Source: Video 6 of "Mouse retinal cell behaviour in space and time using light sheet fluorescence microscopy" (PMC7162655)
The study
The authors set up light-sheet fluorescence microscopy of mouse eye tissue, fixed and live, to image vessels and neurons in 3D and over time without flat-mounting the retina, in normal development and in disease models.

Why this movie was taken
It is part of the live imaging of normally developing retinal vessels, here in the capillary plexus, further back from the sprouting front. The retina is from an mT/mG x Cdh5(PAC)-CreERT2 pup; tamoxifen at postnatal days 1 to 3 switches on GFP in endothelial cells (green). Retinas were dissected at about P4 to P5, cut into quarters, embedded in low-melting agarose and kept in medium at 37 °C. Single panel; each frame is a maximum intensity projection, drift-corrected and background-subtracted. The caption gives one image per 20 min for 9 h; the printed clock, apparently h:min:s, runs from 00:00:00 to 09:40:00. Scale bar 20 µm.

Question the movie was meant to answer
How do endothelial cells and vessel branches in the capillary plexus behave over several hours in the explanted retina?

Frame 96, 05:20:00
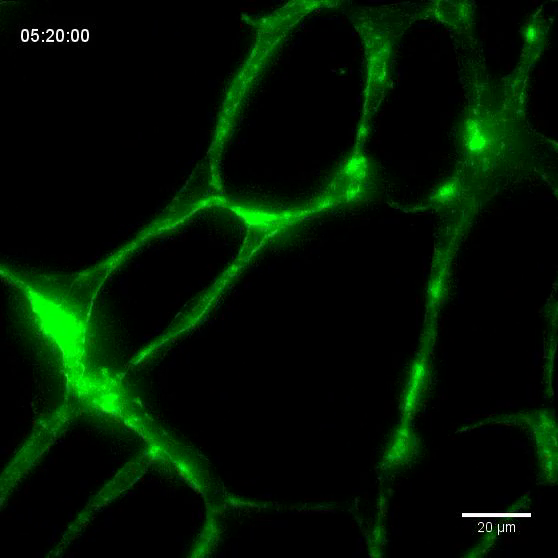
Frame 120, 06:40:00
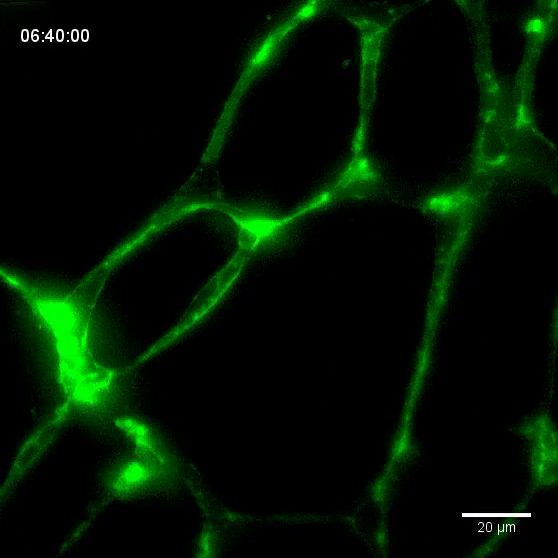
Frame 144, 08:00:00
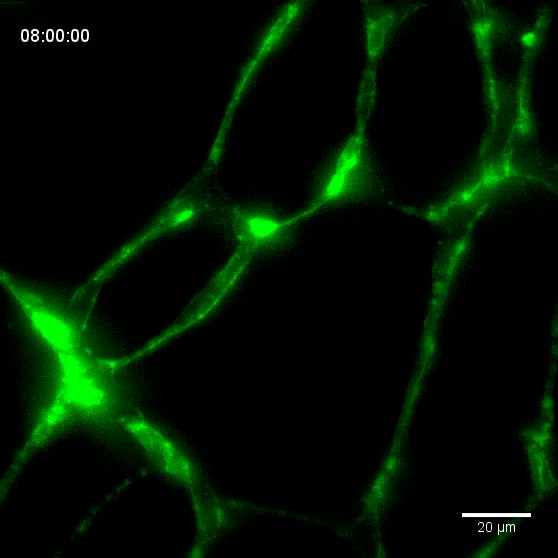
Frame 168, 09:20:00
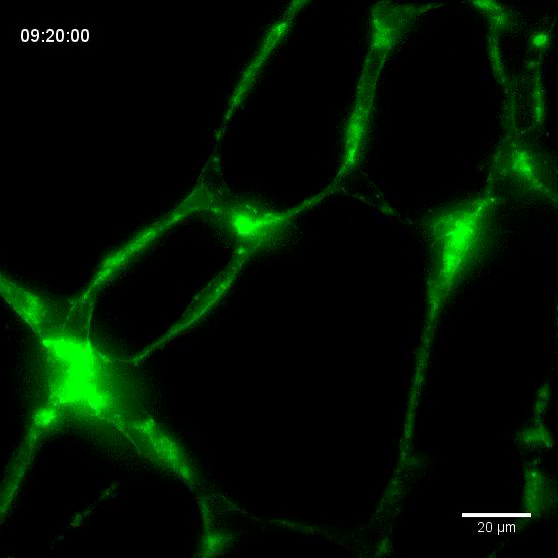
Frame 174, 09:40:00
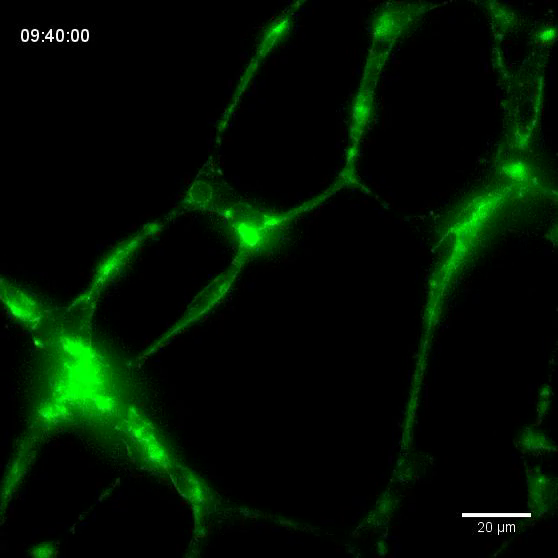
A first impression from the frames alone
The lower half of a vessel switches partner: the new connection takes over as the original one thins. At 00:00 the upper-left vessel runs unbroken to the left node. After the sprout joins, the lower half becomes continuous with the mid-plexus node through a bright arch, while the upper half separates from it by dim membrane from about 05:40 and becomes a thread by 09:00. The net result resembles a neighbour exchange, not simple addition of a branch. New contact might draw the cell off its old partner by tension or by competition for the same cell. It happens without circulation, so flow is not needed for such rerouting here.

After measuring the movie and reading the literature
Vessel gains a branch, then loses its neighbour
In one spot of one cultured newborn mouse retina, a side branch joined a capillary, let go, and joined again, and the stretch of capillary just above the join then shrank to a beaded thread; two other stretches with no lasting new join shrank at least as much, so the join is not shown to be the cause.

No test of cause is possible with this movie, and the one comparison it allows counts against a specific cause. Three of seven tracked segments ended as threads, and only one of the three adjoins a lasting new joint. What follows is one event in one retina.

The change of connections is real. A sprout from the middle branch reaches the upper-left capillary at about 1:40-2:00 on the printed clock. That contact fails: at 3:00-3:40 the tip has rounded up and a dark gap is open. It rejoins at 4:00-4:20 and is a bright arch by 5:20. A process of the upper vessel touches the elbow at 5:00-5:20, has withdrawn by 5:40 and leaves a dim sheet; by 8:40 the upper segment is a thread. The first reader described the end state correctly but missed the break and rejoining.

Bleaching does not explain it. Relative to the frame, the upper segment keeps 0.40 of its signal and the lower half 0.98; widths fall from 5.8 to 1.9 and from 5.1 to 3.1 µm. A second method shows loss beginning beside the joint at 5:40 and reaching further up by 8:40. That gradient favours a process centred on the joint.

Other measurements go the other way. The bottom bridge kept only 0.25 and the lower-left branch 0.11 of their signal with no lasting new joint, and six of seven segments narrowed. Upper narrowing began before the lasting arch, around the first touch. The upper end pulls away from the arch, not into it. The new strand itself weakens at 8:00 and 9:40. Two other new contacts in the field failed, so only one lasting joint can be judged.

I read this as anastomosis followed by retraction from one limb, the known pruning order, in a plexus thinning in culture. That bright and dim regions are different cells, and any tension or competition, remain inference.

The nearest paper describes the same topology in the zebrafish eye, including laser ablation of the new vessel sparing the old limb; about 40% of limbs still pruned with the heart stopped. Joining of a venous sprout also releases the aortic link in the fish trunk. So neither the swap nor pruning without flow is new in kind. What remains is a live example in mouse explant.

The source paper shows this junction joining in Fig 4b and mentions the connection, but not the parting, rejoining or loss. Its figure times and clock disagree, so rates should not be quoted. The other opened movies do not test the point.

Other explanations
1. General thinning in culture, coincident with the arch: about 45% as the reason for this loss (compatible with the reading above, which needs no cause). FOR: 2 of 3 threads lack a lasting joint; 6 of 7 segments narrow. AGAINST: loss of signal is confined to one side of the joint and starts there.
2. The joint draws the cell off by tension or competition (first reader): about 20%. FOR: detachment (5:40) follows the stable arch (4:20-5:20); sharp elbow at the arch; loss begins at the joint. AGAINST: early narrowing; the upper end withdraws away from the arch; losses elsewhere; N = 1.
3. Tissue stretch: about 25% as a contributor. FOR: the top node leaves the field. AGAINST: loss starts at one end, and a bright end withdraws.
4. Imaging artefact (bleaching, focus, drift correction, background subtraction): about 7%. AGAINST: the arch brightens as the link fades in the same frames. Background subtraction can hide a faint link, so "thread", not "severed".
5. Overlap in projection, not a true joint: about 15%. The continuous bright strand argues against it, but no 3D data were available.

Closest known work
NEAREST: PMC3795766 (opened, passages), zebrafish eye. A new sprout joins a vessel, makes a Y, and one limb rearranges and detaches; laser ablation of the new vessel keeps the old limb. Stopping the heart blocked pruning in about 60%, but about 40% still pruned, and its authors infer flow-independent mechanisms. So both the sequence and "flow is not always needed" are in print. Differs: fish, in vivo, with apoptosis.
PMC4401640 (opened, passages): venous sprout joins an intersegmental vessel and the aortic link lets go by cell retraction (live fish); fixed mouse retina gives the four-step regression. Differs: mouse evidence static, flow proposed as driver.
PMC4401649 (opened, passages): type I pruning to a last thread; impaired without flow.
PMC6045577 (opened, passages): live, perfused mouse cornea, fusion and the same pruning types.
Abstract only: PMC8318303, PMC3419171, PMC8669669.
LEFT AS NEW: one live example of join, part, rejoin and loss of the adjoining limb in explanted mouse retina; none found in 9 searches.

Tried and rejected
Raw brightness: rejected for a 2.8-fold decline and early saturation. Arch path before contact returned 0, a useful negative control. Strut width at 1:20-2:00 and near-joint widths after 6:00 are noisy and not interpreted. Two other new contacts examined: a lower-right bridge, joined at 3:00-3:20 and parted by 4:20; a right-hand link, re-formed about 4:00-4:20 and a thread from 5:20. Neither lasted as a vessel, so neither tests whether a stable joint leads to neighbour loss. Against the swap reading: the arch and lower half are also weak at 8:00 and 9:40, so the new connection is not steadily dominant. Ring about 5 µm at the elbow at 9:40 not identified. Fig 4b timing compared by eye only; Videos 5, 19, 20 viewed, not measured.

